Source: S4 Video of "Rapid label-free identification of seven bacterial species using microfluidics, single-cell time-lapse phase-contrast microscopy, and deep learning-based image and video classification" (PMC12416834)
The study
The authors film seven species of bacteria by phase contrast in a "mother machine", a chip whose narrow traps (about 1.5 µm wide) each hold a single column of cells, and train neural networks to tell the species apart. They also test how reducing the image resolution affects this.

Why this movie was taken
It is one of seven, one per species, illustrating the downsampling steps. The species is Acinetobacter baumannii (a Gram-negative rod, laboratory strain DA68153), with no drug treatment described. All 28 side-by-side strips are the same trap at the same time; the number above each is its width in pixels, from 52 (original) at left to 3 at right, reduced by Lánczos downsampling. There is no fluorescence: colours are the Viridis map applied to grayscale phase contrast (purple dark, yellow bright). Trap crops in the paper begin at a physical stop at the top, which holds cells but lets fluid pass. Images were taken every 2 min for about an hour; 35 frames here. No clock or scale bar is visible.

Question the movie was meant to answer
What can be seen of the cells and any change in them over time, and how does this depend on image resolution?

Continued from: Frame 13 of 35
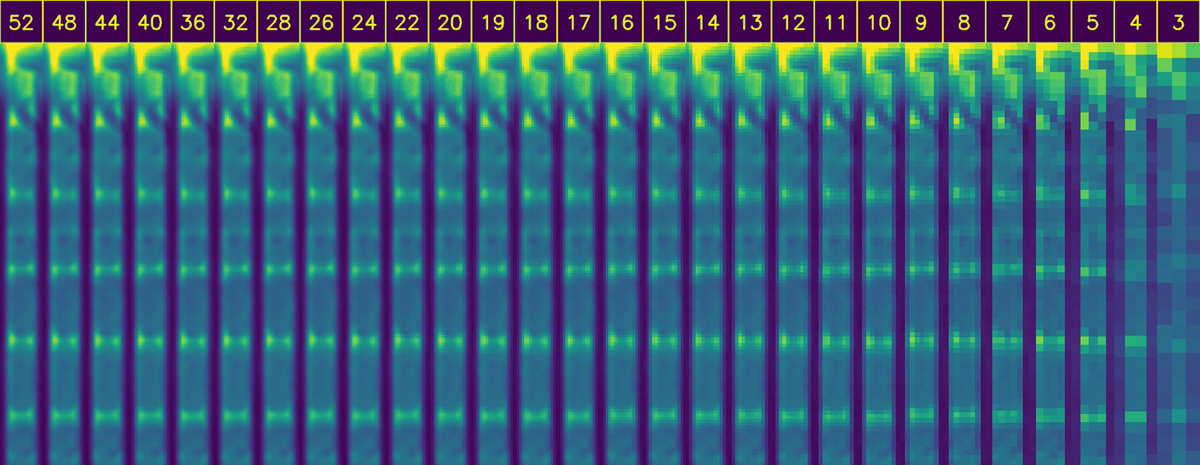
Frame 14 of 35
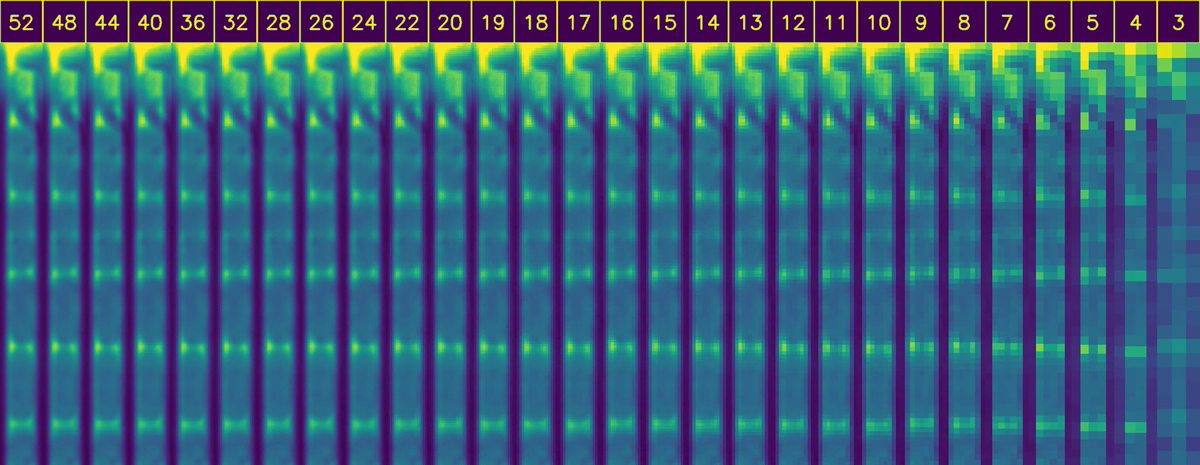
The stop-facing neighbour is probably preparing its own division: its paired midcell edge marks are a little clearer on both sides and stay almost exactly halfway along the cell as it lengthens by about 3%. In other rods, FtsZ rings are centred this way before constriction shows, and in this species a septal wall synthase gathers at midcell before septal wall is made [PMC9765026]. Early infolding of the envelope is therefore plausible, though the marks remain much weaker than the long cell's. The darker patch beside them has lost about half its contrast within 2 min. It faded before, some 12 min ago, and came back at the same fraction of the cell's length, so a body carried in the cell and shifting through focus fits better than a passing density change.

Growth stays steady. The measured stretch gains about 3%, with displacement rising away from the stop, and both halves of the long cell lengthen by about 3%. Its constriction keeps strong edge spots and a dimmer centre, so septum closure is still unresolved.

At 4 pixels this constriction dims slightly despite being unchanged at finer resolution, again because of sampling.

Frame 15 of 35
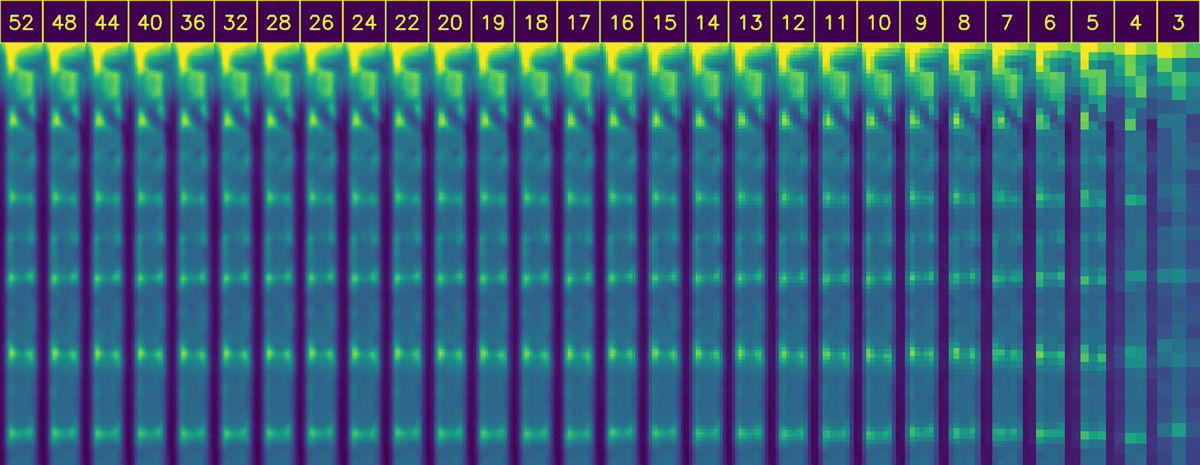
The stop-facing neighbour is probably in early constriction. Its midcell edge marks are again a little more distinct, especially on one side, and remain centred as the cell lengthens by about 3%. Gradual strengthening over several frames, in step with midcell, fits envelope beginning to fold inward under a centred division ring better than passing focus drift. The middle is still nearly as dark as the rest of the cell, so most of the cytoplasm between the halves appears continuous. The innermost cell carries weaker paired marks at its own midcell, which have also been strengthening over the last few frames. The two cells lie on either side of the site that was constricting at the start, so they are probably sisters running nearly in step.

Growth remains shared along the file: the measured stretch gains about 3%, with displacement rising away from the stop. Both prospective daughters of the long cell lengthen by about 3%. The band between them keeps its bright edges and dimmer centre, with no visible advance toward separation.

At 4 pixels the junction nearest the stop becomes prominent while the outermost one dims, though finer strips retain both. The neighbour's early marks are hard to detect in the coarsest strips.

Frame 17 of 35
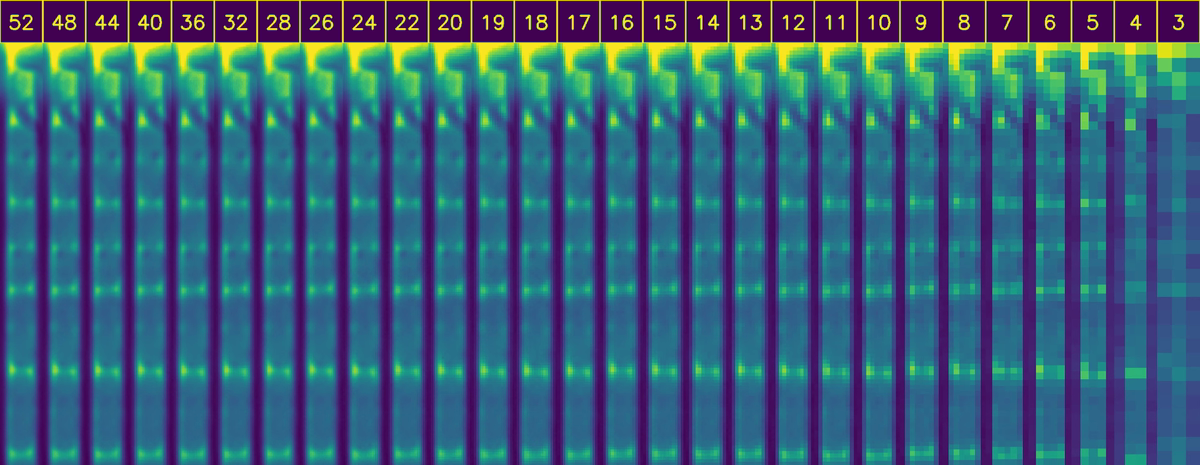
The stop-facing neighbour has moved further into constriction, in both 2-min steps. Its midcell marks, uneven and weak before, are now distinct spots at both edges, with a still dim centre. The envelope is probably folding in from all sides around a centred division ring, repeating the long cell's earlier sequence; most of the cytoplasm still looks continuous. The innermost cell follows with weaker paired spots at its own midcell. The neighbour's dark patch is clearer again, just open-endward of its division site and at the same fraction of the cell's length, which supports a feature carried in the cell. The innermost cell's dark spot likewise stays just stop-ward of its site.

The neighbour gains about 9% in 4 min and the file roughly 7%, so growth continues during constriction at the fast end of the earlier range. Both prospective daughters of the long cell lengthen, with their shared band little changed. The stop-facing one carries faint midcell edge marks, too weak to call a new division site with confidence.

At 4 pixels the neighbour's constriction is still lost.

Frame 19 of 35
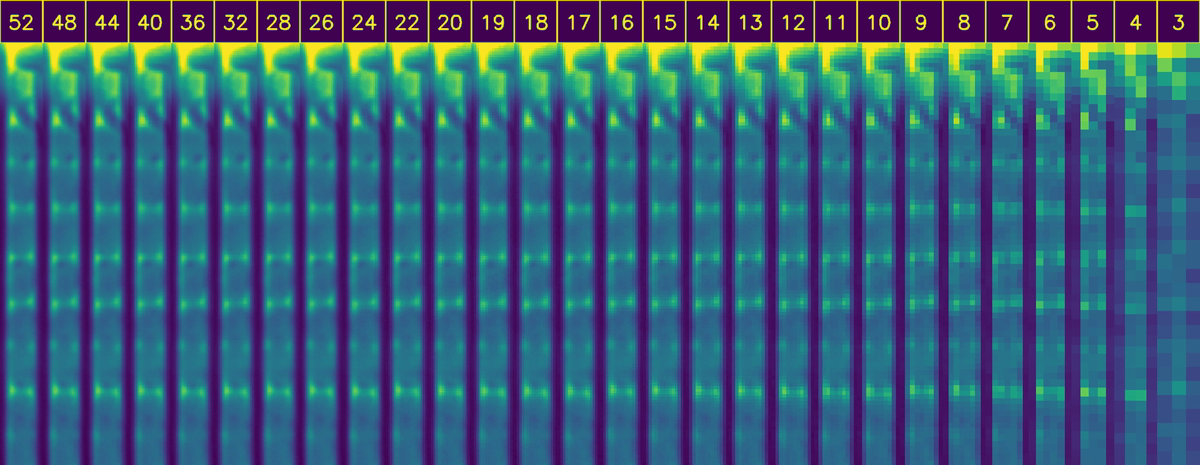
A new round of division is starting across the file. Most advanced is the stop-facing neighbour: its midcell spots strengthen through both 2-min steps and now nearly match the full junctions, with a brighter but still dim centre. Its envelope has probably folded much deeper, though septum closure is again unresolvable. The innermost cell follows about 4 min behind, its paired spots now as strong as the neighbour's were at the start of this interval. The dark patch beside the neighbour's site has persisted and moved with the cell, so a feature inside the cell is now likelier than passing focus drift.

The long cell's stop-facing half now has distinct paired spots at its own midcell, so it is probably beginning constriction and behaving as an independent cell. That favours a completed division behind it without proving it.

The file gains about 8% in 4 min. With the preceding interval, this implies doubling nearer 35–40 min, faster than my earlier 45–50. The outermost junction has been pushed out of view.

At 5 pixels the neighbour's constriction registers; at 4 it remains unreliable.

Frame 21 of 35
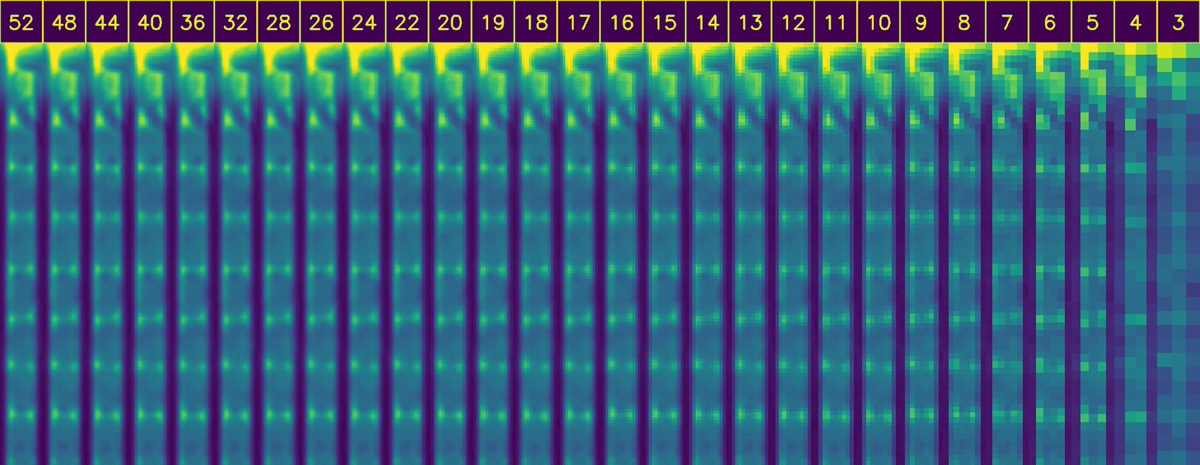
Division has now spread to three adjacent cells. The innermost cell and the long cell's stop-facing daughter both constrict strongly: their paired midcell spots grow through both 2-min steps, and in the second their centres brighten abruptly, roughly doubling. The envelope is probably folding deep from all sides in both. The stop-facing neighbour, a few minutes ahead, has reached its plateau, with spots like those of full junctions and its dark patch still beside the site. The long cell's other daughter showed faint paired marks before its midcell reached the crop edge, so the sisters may be nearly in step, as closely related cells often are.

Each of the three cells gains about 7–10% while constricting, and displacement still rises away from the stop. This growth is uneven: cells lengthen by about 3% in the first step but by about 5% in the second, all of them together. A jump shared by every cell for one step is more likely a longer gap between images than a change in the cells, so it does not support faster growth, and the sudden deepening of the constrictions may also owe something to it.

Both newer constrictions now register at 5 pixels but remain unreliable at 4.

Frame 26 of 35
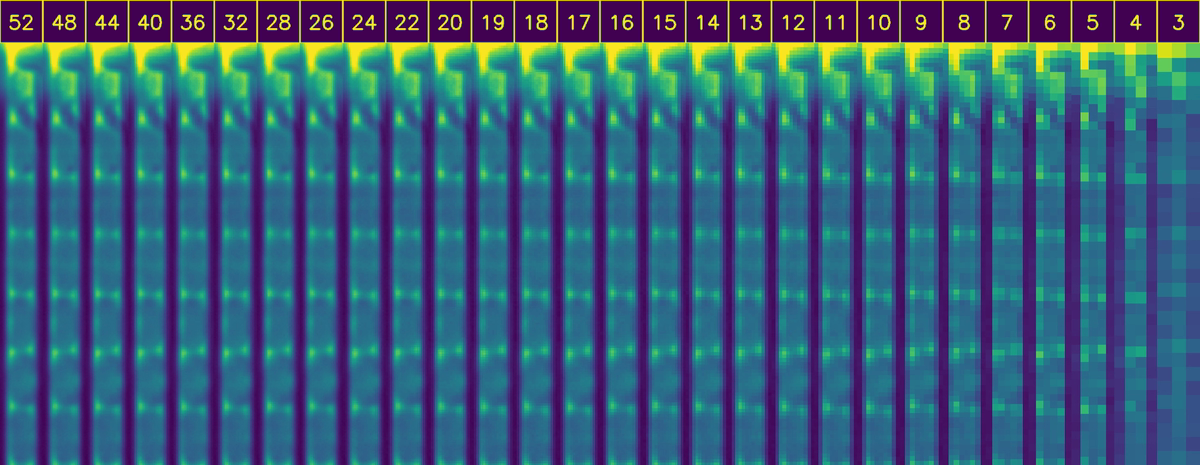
The file has passed from a burst of constriction into a phase that is mainly elongation. In the long cell's stop-facing daughter, the midcell spots strengthen and the centre brightens within the first 2 of these 10 min, then both level off near the brightness of older junctions. The innermost cell's site also stays bright but lopsided. The daughters are probably finishing septa and remodelling them into new poles, or are already sealed; their contact still hides which.

No further strong boundary appears. The spacing between successive boundaries grows by roughly 15–20%, with displacement still rising away from the stop, so the prospective daughters all keep adding envelope. Growth runs near 3.3% per 2 min throughout, a doubling time of about 43 min, so the fast steps just before did not last. The dark patch stays beside the neighbour's division site, hard to tell from the dark new pole it now borders, and the innermost cell's spot keeps its place on the stop-facing side of its own site. Each body has thus ended up beside a new pole.

Most daughters show only faint, pale texture near their middles. In the stop-facing half of the long cell's stop-facing daughter, the middle turns paler along one side in the last few minutes, and the neighbour's open-end daughter gains a pale streak along the opposite edge. Both are too diffuse and one-sided to call division sites.

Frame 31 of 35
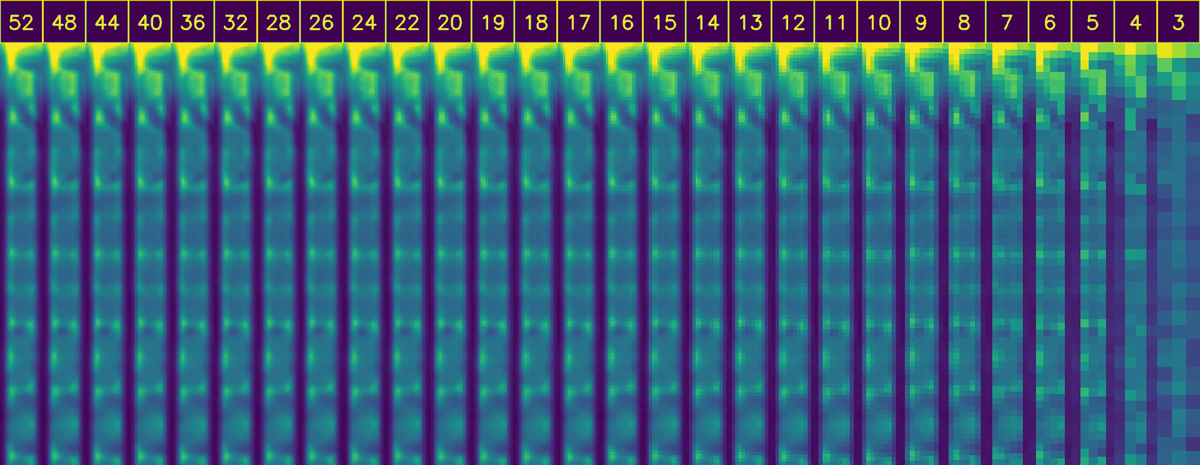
The file is entering another round of division while elongating at an unchanged pace. The innermost cell's open-end daughter and the neighbour's stop-facing daughter both develop paired edge spots at midcell, strengthening steadily over these 10 min with a darker centre between them, as their mothers' sites did. Their envelopes are probably starting to fold inward from all sides. The innermost daughter beside the stop shows a fainter pair. The cells behaving as separate units, each with its own midcell marks, favours completed divisions between them, without showing separation.

The neighbour's open-end daughter brightens strongly along one edge of its midcell but hardly at all on the other. Next to it, the stop-facing half of the long cell's stop-facing daughter develops a broad pale middle, strongest on the opposite side. The junctions here are slanted, so these crowded cells may be tilting to alternate sides of the trap; one-sided constriction or lower cytoplasmic density is also possible.

Successive boundaries move about 15–19% further apart over 10 min, so doubling still takes roughly 43 min and every daughter contributes. The dark patch beside the neighbour's older division site sharpens, inside the open-end daughter's new pole, and keeps its place as the cell grows, which supports a body carried in the cell.

In the coarsest strips, the faint midcell marks cannot be reliably recognised.

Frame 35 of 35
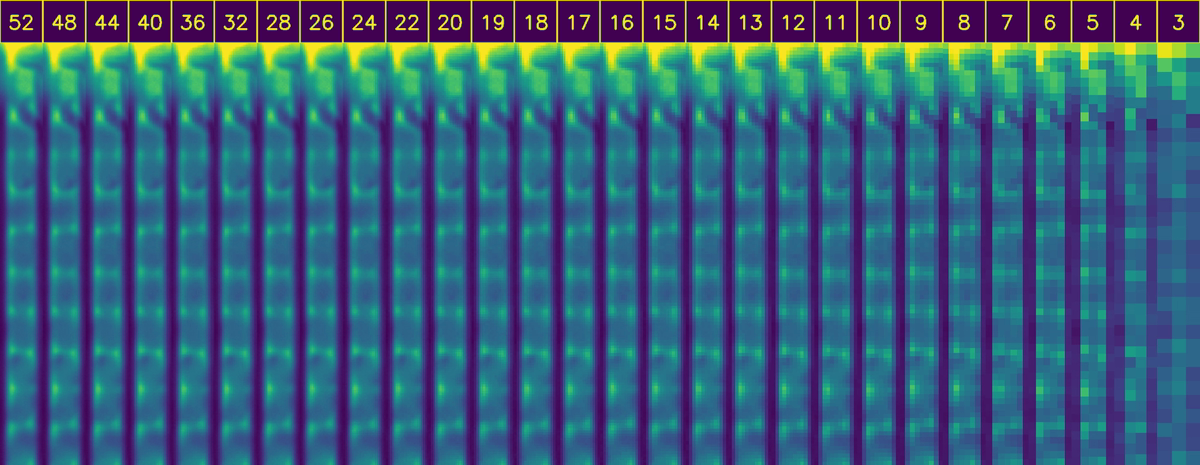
The new round of division is becoming clear in three neighbouring cells. The innermost cell's open-end daughter and the neighbour's stop-facing daughter advance together: their paired midcell spots strengthen through these 8 min and now match the older junctions. In both, the envelope is probably folding in from opposite sides as septal wall is added, though closure remains unresolved. The innermost daughter beside the stop follows with a weaker pair. The neighbour's open-end daughter keeps a strong spot at one edge and gains only a weak one opposite, so uneven indentation is possible, but tilt is not excluded. The cell beyond it has an even brighter pale middle on the other side of the trap, without a sharp midcell line, so its state cannot be read.

Elongation continues through constriction. The daughters lengthen by roughly 13–17% in 8 min, still consistent with doubling in about 43 min. The paired signs appear about 30–35 min after their mothers', which is sooner than one doubling, but onset is hard to time. The dark patch persists beside the neighbour's older site, then weakens in the last 2 min, while the innermost cell's matching spot stays clear.

At 5 pixels the lone spot looks as prominent as a junction, so coarse contrast cannot establish division.

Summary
The system is a single file of *Acinetobacter baumannii* growing between a stop and an open trap end. Every cell adds envelope along the file, so each boundary moves outward further than the one before it. The boundary between the neighbour and the long cell ends about three times as far from the stop after 68 min. That gives a mean doubling time near 42 min, with no lasting change of pace. One step, at 38–40 min, shows about 5% lengthening in every cell at once and is probably a longer gap between images.

Division proceeded at local sites within this steady growth. The site nearest the stop, already constricting, advanced in the first 4–6 min. The long cell's paired midcell spots were clear by about 12 min, deepened at 16–18 min and then levelled off. Its stop-facing neighbour constricted at 32–36 min, followed by the innermost cell and the long cell's stop-facing daughter at 36–40 min. Mainly elongation followed, then new paired sites in three daughters, two of them strong, from about 60 to 68 min. FtsZ-guided septal wall growth probably drives this, although neither FtsZ nor completed separation is visible.

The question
The movie answers partly. At full width, growth is clear throughout and constriction can be followed from faint band to strong junction (frames 7–10, 15–21, 31–35). Septum closure is not resolved at any width, because contacting daughters and a constricting cell look alike (frame 10).

Detectability depends on division stage. At 5 pixels, wide gaps and advanced constrictions register (frames 1, 9, 19), but early ones are largely lost (frames 1, 15), and a lone edge spot passes for a junction (frame 35). At 4 pixels, boundaries appear and vanish through sampling (frames 2–6, 11). At 3, individual cells cannot be followed. One trap cannot show whether species remain distinguishable.

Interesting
1. The long cell constricted strongly at about 1.4–1.5 times the length of the cells that constricted at 36–40 min, and its stop-facing daughter followed only about 24 min behind. The last two strong sites formed in cells about 15% shorter again. This is not a steady trend: the site constricting at the start lay in a pair no longer than the later dividers. Size-linked division catching up after one delayed division would fit, and so would adaptation to the trap. The long cell's excess length is clear; the cause is not. Many lineages with FtsZ and chromosome reporters could separate these.

2. The boundary between neighbour and long cell starts as a bright gap, but its centre loses about half its contrast by frame 35 while its edges lose less. Trap-wall contrast and the boundary's width hardly change, so focus drift alone is less likely. Growth against wall friction may press the poles together. The slanted junctions and alternating one-sided bright edges late in the file would also fit crowding that tilts the cells. Confidence is low. Membrane dye, focal stacks and traps of different lengths would test this.

3. A dark patch sits about 60% of the way along the neighbour for nearly the whole movie, varying in contrast but keeping its place, and ends inside a new pole beside the division site. The innermost cell carries a matching spot on the stop-facing side of its own site from about 16 min on. These are fairly certainly carried in the cells; their identity is open. This species accumulates polyphosphate [PMC9430702], one candidate. Granule stains with focal stacks would test it.

